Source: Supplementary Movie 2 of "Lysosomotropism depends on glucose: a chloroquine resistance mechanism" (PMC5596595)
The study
The authors treat 4T1 mouse metastatic breast cancer cells in culture with chloroquine (CQ, a weak base that accumulates in lysosomes), alone or together with withdrawal of nutrients, and test what this does to cell survival, autophagy and lysosomes.

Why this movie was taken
It belongs to a set of eight live-cell movies that appear to cover four media (full-nutrient; serum-free; serum- and glucose-free; serum- and amino-acid-free), each with or without 25 µM CQ. The condition in this file is not printed in the frames or given in the caption; from the numbering it may be serum-free medium without CQ or full-nutrient medium with CQ, but this is unsure. Unlabelled cells, greyscale, no fluorescent marker; one field, imaged in an Incucyte Zoom at 37 °C and 5% CO2. One frame per hour; printed clock from day 0, 0:00 to 23:00, within the 24 h treatment. Scale bar 100 µm.

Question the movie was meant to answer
How do the shape, number and coverage of the cells behave over about a day in this condition, and does any change appear, and when?

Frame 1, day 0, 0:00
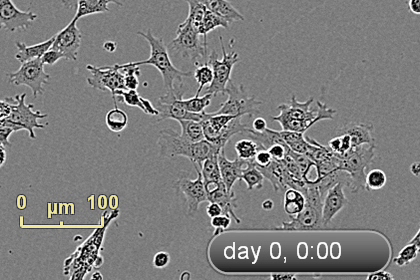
These are 4T1 mouse breast carcinoma cells, which grip the dish through integrin adhesions, spread by actin-driven protrusion and touch neighbours in loose, mobile islands. In full medium, serum growth factors, glucose and amino acids keep mTORC1 active, so cells grow and divide. When nutrients fall, mTORC1 activity drops and autophagy delivers cytoplasm to acidic lysosomes, which recycle it. Chloroquine becomes protonated and trapped in lysosomes, swelling them and blocking autophagosome fusion and degradation. The experiment asks whether cells can stay attached and keep multiplying under such stress; which condition this field received is uncertain.

At the start, most cells look viable and well anchored. They lie flat in a central island and smaller groups, with pointed protrusions, thin lamellae and nuclei with distinct nucleoli, while much of the dish is still free for growth. A minority are rounded, some smooth and possibly mitotic, others shrunken and lumpy and probably dying; one still image cannot separate these reliably. A few cells already contain very large clear vacuoles, and a ragged, granular elongated cell or cell group lies apart. Because these exist in the first frame, they cannot by themselves be assigned to chloroquine or starvation, especially as the delay between treatment and this frame is unknown.

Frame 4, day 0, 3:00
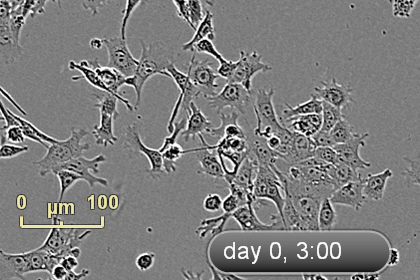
Most cells are still actively migrating and well attached, and at least one has probably completed division, so this medium has not halted movement or the cell cycle within three hours. At the island's outer edge, a smooth round cell is replaced within an hour by two small neighbouring cells, which then flatten and extend protrusions: the expected sequence of mitotic rounding, cytokinesis and re-adhesion. That makes it mitotic rather than dying.

Cells on the opposite side loosen from one another and elongate. One rounded body stays linked to the island by a thin straight process, probably a tail still anchored while actomyosin pulls the cell body away. The ragged group now includes flat, spread cells, so it was at least partly living.

At the upper right corner, another smooth round cell becomes two touching lobes by 1:00 and then a flat, elongated, granular body without a halo. Division followed by slow re-spreading, with the daughters staying together, fits better than blebbing death. Large vacuoles persist and deform in a few cells, but most cells do not acquire them, so there is no sign yet of population-wide, chloroquine-like swelling; smaller lysosomal changes could go unseen without a marker.

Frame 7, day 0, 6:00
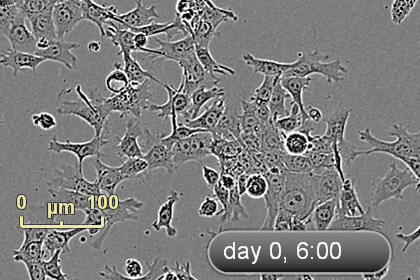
The cells keep migrating, spreading and probably dividing, so this medium still supports adhesion and energy-demanding actin remodelling at six hours. Islands that were separate at 3:00 now join into a branching network as cells from the upper and left groups extend processes toward the central island. Much of this gain in coverage comes from movement and spreading, including cells entering the field, so it is not a measure of proliferation. Above the central island, a bright rounded cell at 4:00 has a banded interior suggesting late mitosis; it is lumpy an hour later, and flat cells occupy that area by 6:00, though their lineage is uncertain.

The island's large vacuole is no longer visible, and smaller ones in a neighbouring cell appear and clear within about two hours, unlike steadily accumulating swelling. One huge vacuole persists on the left, perhaps swollen fluid or an engulfment compartment. A few loose, lumpy bodies are probably dying cells, but death remains scattered.

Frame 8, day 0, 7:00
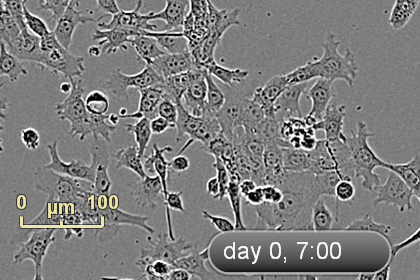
At least one cell in the central island is now dying. A smooth, round cell on its right side has become a cluster of separate, refractile blebs within an hour. Apoptosis is the likely route, with caspases activating ROCK and actomyosin pressure forcing membrane off the cortex, though failed mitosis could end the same way without a death marker.

A second round cell at the island's lower edge is replaced by two touching bodies of similar size. That fits cytokinesis, but their lumpy surfaces also allow fragmentation; re-spreading would settle it. To the right, an elongated cell has probably rounded up, still tethered by a beaded thin strand, from either mitotic entry or loss of adhesion.

Neighbouring cells keep migrating and extending long processes, and the very large flat cell, perhaps polyploid, stays spread. The vacuolated body on the left has shifted by tens of micrometres without vacuoles becoming general. Death therefore remains local, and nothing yet shows a population-wide stress response.

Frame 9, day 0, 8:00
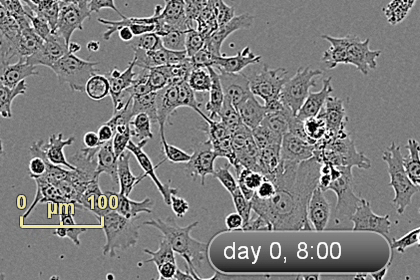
The cells are still remodelling their adhesions quickly, while a few on the island's lower and right sides contract or go further into what looks like death. Below the island, the smooth round cell is probably now the triangular spread cell in the gap, joined to the island by a long tail. If so, its rounding was reversible. Above it, a cell or pair with two nuclei has a smooth, inward-curving edge, as expected when actomyosin tension pulls membrane taut between anchored points.

The two touching bodies at the lower edge remain rounded and lumpy; without re-spreading, fragmentation is now likelier than cytokinesis. The tethered round cell has left its place, and three small dark, haloed bodies sit at the end of a beaded strand that runs much as its tether did. It may have been pulled along the tether and contracted, or begun to fragment; this frame cannot decide. The earlier bleb cluster is more compact, and a small spiky cell has contracted into a knobbly body. The large vacuole's clear lumen now looks granular. Most neighbours stay spread, so death remains scattered.

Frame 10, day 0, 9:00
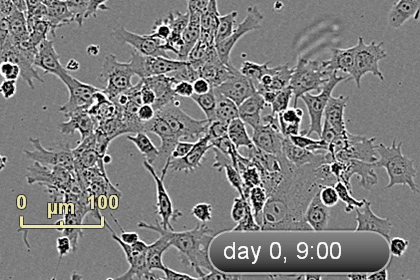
The cells are closing gaps in the network by spreading, and the balance of evidence shifts back toward division. Below the upper group, the cell or pair with two nuclei no longer pulls into a taut arch: it has advanced as a broad sheet and filled most of the gap, probably by Rac-driven actin protrusion with new adhesions.

At the island's lower edge, the two touching bodies have probably lost their strong refractile halos and become elongated, granular and flatter. My reading of likely fragmentation now looks too firm, because re-adhering daughters fit better, though their lumpiness leaves doubt. On the right, a smooth round cell and an attached spindle now sit at the end of the beaded strand, which favours contraction over death for the tethered cell.

The small knobbly body remains rounded and has drifted, consistent with lost adhesion. Spread cells have closed around the left-hand vacuole, which is now a ring about 25 µm across with dark inclusions and refractile material at its rim, so it is probably held against or inside a cell. Clear vacuoles have not become general, so the population still shows no shared lysosomal swelling or arrest of movement.

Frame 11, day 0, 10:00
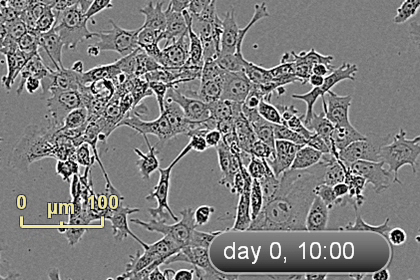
The cells are cycling between rounding and spreading while contractile tension reshapes the network. At the central island's lower edge, the two elongated, granular bodies have become attached spindles, which strengthens the reading of re-adhering daughters over fragmentation. Beside the very large flat cell, a smooth round cell is replaced by two smaller touching cells, so probably another division.

Higher up, the suspected new daughter pair has left its place. The cells may have flattened or moved, so that division remains unproven. Farther down, two spread cells with spiky edges have probably retracted into lumpy, round bodies, one pulled out along a thick process; contraction and partial loss of adhesion fit better than simultaneous mitosis, and death is possible.

Neighbouring sheets close one lens-shaped gap while taut, concave edges border others, as actomyosin pulls between anchored points. In the left part of the network the large compartment is clear and bright-rimmed again and stays lodged among spread cells, perhaps a vacuole or engulfed body, but most cells remain spread without such vacuoles.

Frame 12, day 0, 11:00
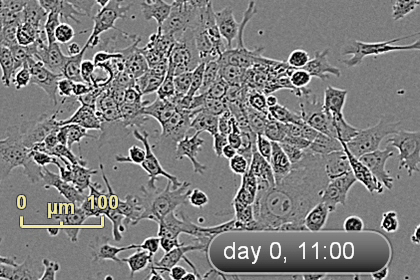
The cells keep cycling between rounding and re-spreading, and rounding is somewhat more common this hour. Along the upper right branch, two round cells with strong halos stand slightly apart where two smaller, touching bodies sat. They could be daughters swelling after cytokinesis or two separate cells rounding up; re-spreading would decide. Beside the very large flat cell, the suspected daughter pair has given way to flat cells, which supports division there, though lineage is not certain.

The thick process holding one lumpy cell has gone, probably after its adhesions let go. A small spiky, attached cell now lies near that site, so recovery is as plausible as death, while two other lumpy round bodies sit on the island's flank. On the left, a thin, dark crescent of cell borders the clear compartment, which fits a distended vacuole or an engulfed-cell space. Most neighbours lack such compartments, so this medium still shows no general vacuolation or detachment.

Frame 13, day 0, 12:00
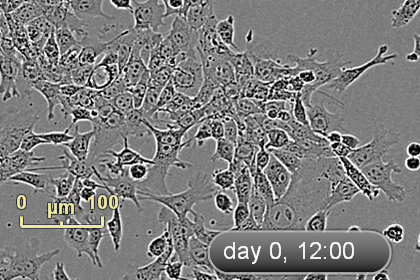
The cells have swung back toward spreading, so the extra rounding an hour ago was probably temporary, not the start of collective detachment. On the upper right branch, the two haloed round cells give way to broad, thin lamellae and one small rounded body. At least one probably re-spread, but sisterhood remains unproven. An elongated cell beyond them shortens, moves inward and now touches that sheet.

Above the very large flat cell, a wedge-shaped cell has probably flattened into a broad polygon, while one nearby is compact and bright-edged, either contracted or entering mitosis. Where a tapered tail ran along the right flank, several compact bodies now cluster; contraction, division or fragmentation could each explain them. Two equal, touching round cells near the right edge suggest recent cytokinesis.

Within the central gap, a cell forms a wide bridge, continuing network closure. The large clear compartment persists without general vacuolation, so twelve hours in, adhesion and motility are still maintained.

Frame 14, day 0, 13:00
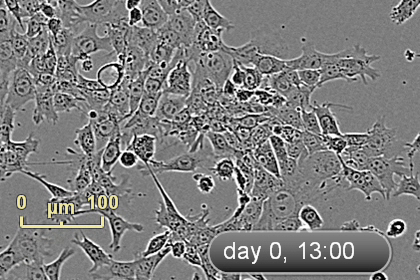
Contractile tension now outweighs spreading around the central gap, while cells on the outer right flank spread. The broad bridging sheet has given way to a compact, granular cell, a thin flat cell with a straight free edge, and a long, taut process running to the lower group. Actomyosin probably pulled the sheet back faster than adhesions could hold it, partly reversing closure, though migration makes cell identities uncertain. Along the island's lower flank, cells have narrowed into a dark, beaded edge. One lumpy round cell now lies farther into the gap with a small bleb beside it, so loss of adhesion and early death are both plausible.

Near the right edge, the two equal round cells are replaced by spread cells, which strengthens the reading of recent cytokinesis. The elongated cell on the upper branch has probably joined it with a fan of spiky protrusions. The large clear compartment persists, but vacuolation and death remain local.

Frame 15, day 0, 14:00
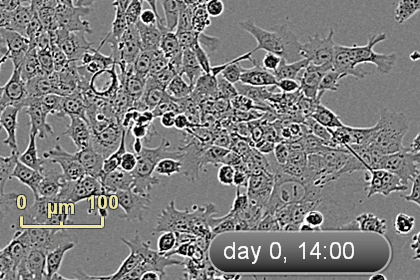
Cells around the central gap exchange tension for spreading, while a new group of rounded bodies forms along its upper edge. The taut process to the lower group has gone, and that group now ends in a broad, spiky sheet. Probably the tether's far anchor released and the cell used the slack to spread. The compact granular cell is no longer recognisable; flat cells and thin lamellae now line the gap, with a contracted, spindle-shaped cell among them.

At the upper left corner, a chain of refractile lumps fits fragmentation of a dying cell, although contracted neighbours are possible. Beside it, two similar round cells touch, one trailing a beaded strand. That strand favours retraction, but recent division remains possible. The lumpy cell in the gap has left its place, perhaps joining the pair at the lower flank.

On the right, a cell is pulling away on a long, straight tether. The clear compartment persists alone, so vacuolation is still not general.

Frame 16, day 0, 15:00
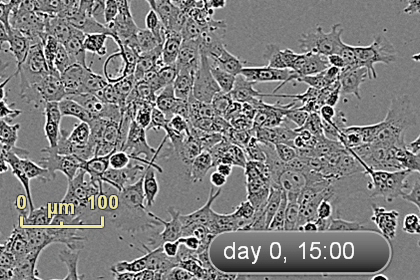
The cells are contracting more strongly across the network, opening gaps on the left and along the upper right branch, yet some of those that had rounded up re-attach. At the central gap's upper left corner, the chain of refractile lumps gives way to spread cells and a compact granular one along a taut, concave edge. My reading of fragmentation there was probably wrong; contracted cells that re-spread fit better. The neighbouring round pair is also gone, with one lumpy, attached cell near its place.

The thin lamellae that lined the gap have largely withdrawn, while a spindle cell trails a long straight process crossing another cell's. These are probably retraction fibres or tails still anchored as actomyosin pulls the cell bodies back. Two lumpy round cells at the gap's right side remain unspread, so early death stays possible.

The clear compartment persists beside a newly opened gap, still without general vacuolation.

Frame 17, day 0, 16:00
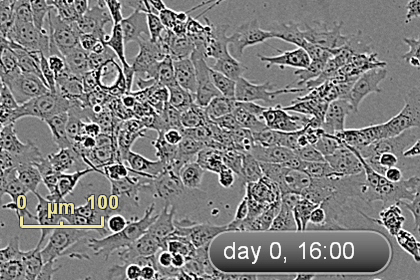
The cells reverse much of last hour's contraction: on the left they spread back into the opened gap, leaving a smaller hole with a smooth, concave edge that suggests tension still acts there. The gap beside the clear compartment is also largely filled, and that compartment is now enclosed by flat neighbours, still without general vacuolation. Along the upper right branch, thin lamellae now bridge to the island, forming a loop around a spindle cell.

Three pairs of similar, rounded cells are present, two along the lower edge and one on the right flank, probably recent divisions, though re-spreading must confirm this. One lower pair was probably already two bodies joined by a narrow bridge an hour ago, as in late cytokinesis. If so, this medium still permits mitosis at sixteen hours.

At the central gap, one lumpy cell has probably flattened while its neighbour stays compact, weakening the case for early death. Inside the left group, two dark, lumpy bodies lie near where a contracted cell sat; fragmentation, rounding or division are all possible.

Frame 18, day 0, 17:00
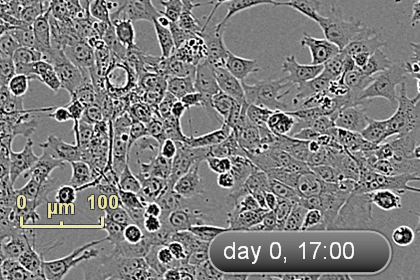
Contractile tension is again redistributing across the island: the cells close one hole and open others. Below the large clear compartment, a cell has pushed a thin, rounded lamella over most of the earlier gap, while a new hole has opened to its right, with taut, concave edges and a fine fibre strung across it. On the left, long straight processes now meet in a Y. One holds a lumpy round cell by a beaded strand, so that cell probably retracted while its tail stayed anchored. The upper right loop has opened into a larger gap, its bridging lamellae withdrawn.

The right-flank pair is replaced by two flatter, granular cells, which supports division at about sixteen hours. One lower pair remains rounded. The left group's dark, lumpy bodies have left their place, so their fate is unresolved. Near the top, a compact cluster of refractile vesicles suggests apoptotic blebbing, though a vacuolated cell is possible. Neither death nor vacuolation has become general.

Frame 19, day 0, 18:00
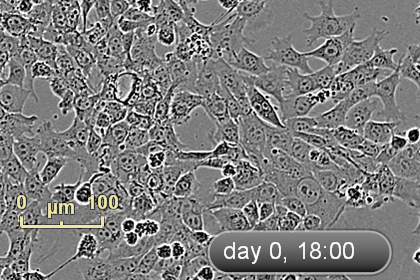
The cells are closing gaps by spreading within the island while tension breaks a bridge at its margin. Below the central gap, broad sheets advance from the right and below and fill much of the space. One of the two lumpy round cells there has probably flattened, which supports reversible rounding over death. The gap above stays open, but its fine fibre has gone, probably snapped or retracted. On the left, a flat cell with a clear nucleus now occupies the former lamella-lined hole.

Along the upper right branch, the long arching bridge has released, and cells beyond it spread spiky protrusions into the free space. At the lower left, a spindle cell has probably contracted into a lumpy body on a still-anchored tail.

On the lower flank, a smooth round cell is replaced by two touching bodies, possibly a division, beside a lumpier cluster that could be fragmenting. The refractile vesicle cluster near the top persists, so its identity remains open. The large clear compartment also remains, without general vacuolation.

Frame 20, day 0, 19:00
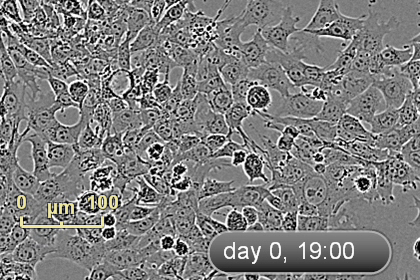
The cells have now closed most of the central gap: flat, nucleated cells occupy the space above the former dark, contracted bridge, as expected when protrusion and new adhesions outpace actomyosin tension. Tension has shifted to the right, where a new gap opens beside narrow, stretched cells. At its upper end, the dark spindle cell has probably become a very large, round, haloed cell. Mitotic rounding of an oversized, perhaps polyploid, cell is plausible, but loss of adhesion could look the same. Another cell rounds up on the left.

At the lower left, the lumpy body has probably re-spread and its tail has gone, which supports reversible contraction. The two lower-flank pairs stay rounded; one has moved without flattening, so their division is still unconfirmed. The lumpier cluster has left its place, while new lumpy bodies appear above, and migration or fragmentation are both possible.

The refractile vesicle cluster and the large clear compartment persist, without general vacuolation or detachment at nineteen hours.

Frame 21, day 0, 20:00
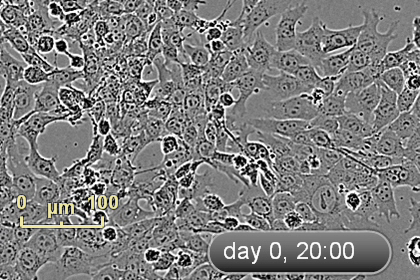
The cells contract strongly on the left and centre, pulling sheets apart faster than protrusion can rejoin them. Flat, nucleated cells give way to a bare gap roughly 70 µm wide, edged by thick, beaded margins and concave arcs, as expected when actomyosin shortens sheets after adhesions release. Smaller gaps open nearby, one crossed by a taut strand, and a dark, spiky clump forms at the centre, where contraction or early death would look alike.

The large clear compartment is no longer recognisable. It probably emptied or collapsed, and its cell may be the coarse, vacuolated body now bordering the gap, though that link is uncertain. The oversized round cell is also gone from its place, with broad lamellae there and no clear daughter pair, so re-spreading is likelier than completed mitosis.

Near the top, the vesicle cluster breaks into compact bodies and beaded strands, favouring fragmentation. Right-flank cells stay spread, so contraction is regional; earlier gaps closed again, and whether these do will show if it is reversible.

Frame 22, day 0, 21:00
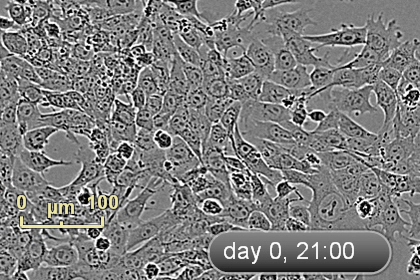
The cells are re-spreading across the left and centre, so last hour's contraction was largely reversible. Into the large left gap, one cell drives a pointed process and neighbours push thin, faint lamellae, narrowing it without closing it; actin protrusion with fresh adhesions probably now outpaces actomyosin pull. Two smaller gaps to its right have filled with flat, nucleated cells, and at the upper left, flat cells replace the tethered round bodies.

The coarse body bordering the large gap has given way to elongated cells with visible nuclei, which weakens my suggestion that it was the collapsed vacuolated cell. The central spiky clump has mostly resolved into spread spindles, favouring contraction over death, though one compact, granular cell remains.

Tension has moved to the right, where a new gap opens beside a long taut process and two dark, compact bodies, either retracting or dying. A small, clear, round compartment appears near the top, but vacuolation is still not general at twenty-one hours.

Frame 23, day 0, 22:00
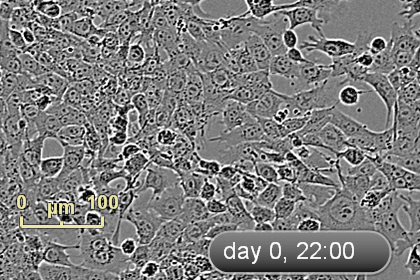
The cells nearly close the large left gap while contraction moves to the centre and right, so tension is again redistributed rather than rising everywhere. On the left, advancing cells have narrowed that bare space to a small, taut-edged hole, and a flat, nucleated cell now fills most of the lens-shaped gap to its lower right. In the centre, a new gap opens, still crossed by a thin process from a spread cell, with compact cells along its lower edge.

On the right flank, a broad, spiky flat cell has probably rounded into a smooth, haloed body about 20 µm across, with a banded interior and one short strand, leaving bare dish around it. Its smooth outline and size favour mitotic rounding, though adhesion loss could do this too. Two more round bodies appear farther up, possibly recent daughters. The two dark, compact bodies are no longer recognisable as a pair, so their fate is unresolved.

The small clear compartment near the top has gone, again unlike progressive vacuolation. At twenty-two hours, most cells remain attached and coverage is dense.

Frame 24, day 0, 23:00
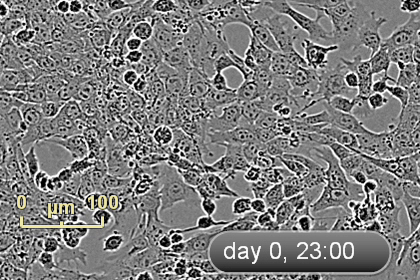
The cells are contracting again on the left and lower centre while closing the central gap, so tension keeps moving around a still-attached network. The left gap has widened again, with compact, rounded cells along its lower edge. Below a large flat cell, its neighbours have withdrawn into a taut, beaded border, and two dark bodies hang on thin processes, probably contracted cells held by their last adhesions. Two more smooth-edged holes open near the top, while flat cells fill most of the central gap.

The haloed right-flank body has left its place, but the gap around it stays open, and three smaller round bodies, roughly 15 µm across or less, now stand along that gap. Two could be its daughters, which would fit mitotic rounding an hour ago; contracted neighbours are also possible. A column of round cells appears at the upper left, two touching as possible daughters; division is unconfirmed. A coarse, vesicle-filled cluster on the lower right may be dying or vacuolated.

At twenty-three hours, cells cover about 95% of this field, against about 40% at the start, through spreading, immigration and probably division. Death and vacuolation remain local, and most flat cells still show clear nuclei without a crowd of granules around them, though subtler lysosomal effects cannot be excluded.

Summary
4T1 cells hold the dish through integrin adhesions, advance by actin-driven protrusion and contract through actomyosin; coverage depends on the balance of these with division, immigration and death. At 0:00 they formed sparse islands. By 3:00 one round cell, and probably a second, had divided, and by 6:00–9:00 spreading and incoming cells had joined the islands into a network. Around 7:00–8:00 a few cells blebbed or fragmented, but several suspected deaths proved more consistent with reversible rounding or re-adhering daughters. Further probable divisions followed, notably at 10:00 and about 15:00–16:00. From about 8:00, as the network closed, contraction repeatedly opened taut-edged gaps that spreading refilled: wide ones at 14:00 and 17:00, then one of about 70 µm that tore open in the dense left part at 20:00, narrowed by 22:00 and widened again at 23:00. A few cells carried large clear vacuoles, some transient, without vacuolation becoming general. At 23:00 most cells remained attached in a nearly continuous layer, with scattered rounded and granular bodies.

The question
The movie answers most of this. Cells cover about 42% of this field at 0:00, 63% at 6:00, 76% at 12:00, 89% at 18:00 and 96% at 23:00, a steady climb, and they become clearly more numerous. Rounded bodies per covered area stay roughly constant. I see no moment of collective rounding, detachment or arrest; the main change is gradual network closure with recurrent local contraction.

The matched movies narrow the condition. This field is an enlargement of part of Supplementary Movie 1 over its first 23 h, so the eight files are probably wide and enlarged views of fewer conditions. Across that wide field coverage also rises about 2.5-fold, from 29% to 74%, so immigration into the small field cannot explain most of the gain. In Movie 3 and its enlargement, Movie 4, cells grow more slowly (32% to 60%) and from about 6:00 their cytoplasm fills with dark granules around the nucleus, as expected of chloroquine-dilated lysosomes and dense bodies (shown in retinal cells, PMC3125200). Such granules never become general here. In Movies 5 and 7 coverage barely rises by 23 h and many cells round up. This field is therefore probably without chloroquine and without severe starvation; full-nutrient medium is the simplest reading, but serum withdrawal alone is not excluded because no label names the medium. Lysosomal changes below this resolution would be missed.

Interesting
First, taut, concave gaps open and close within hours (8:00–23:00), and their location shifts. Actomyosin tension may be locally overcoming adhesion; in models of active wetting, the competition between contractility and traction decides whether a monolayer spreads or retracts (PMC8786814). I am confident of the gaps, moderately of the mechanism. Traction-force microscopy and low-dose blebbistatin would test it.

Second, one large clear compartment can probably be followed from 0:00 to 19:00. It begins as a sphere of about 23 µm tethered to the left group, becomes surrounded by spread cells at 9:00, reaches about 30 µm, and is lost by 20:00, while neighbours lack one. It could be a swollen or dead vacuolated cell taken up by neighbours, an entotic vacuole (entosis gives a large vacuole and a crescent-shaped outer nucleus, PMC10907354) or a macropinosome-derived vacuole. Its presence in the first frame and its single occurrence argue against a drug effect. My confidence in any one origin is low. LAMP1, dextran and membrane reporters, with cells of two labels mixed, would separate these.

Third, a very large flat cell, with a nucleus about 25–30 µm across, nearly twice its neighbours', stays spread from at least 4:00 to 22:00 without dividing. It may be polyploid after failed cytokinesis or fusion; size is clear, ploidy is a guess. Nuclear and membrane labelling, DNA-content measurement and lineage tracking would test this.

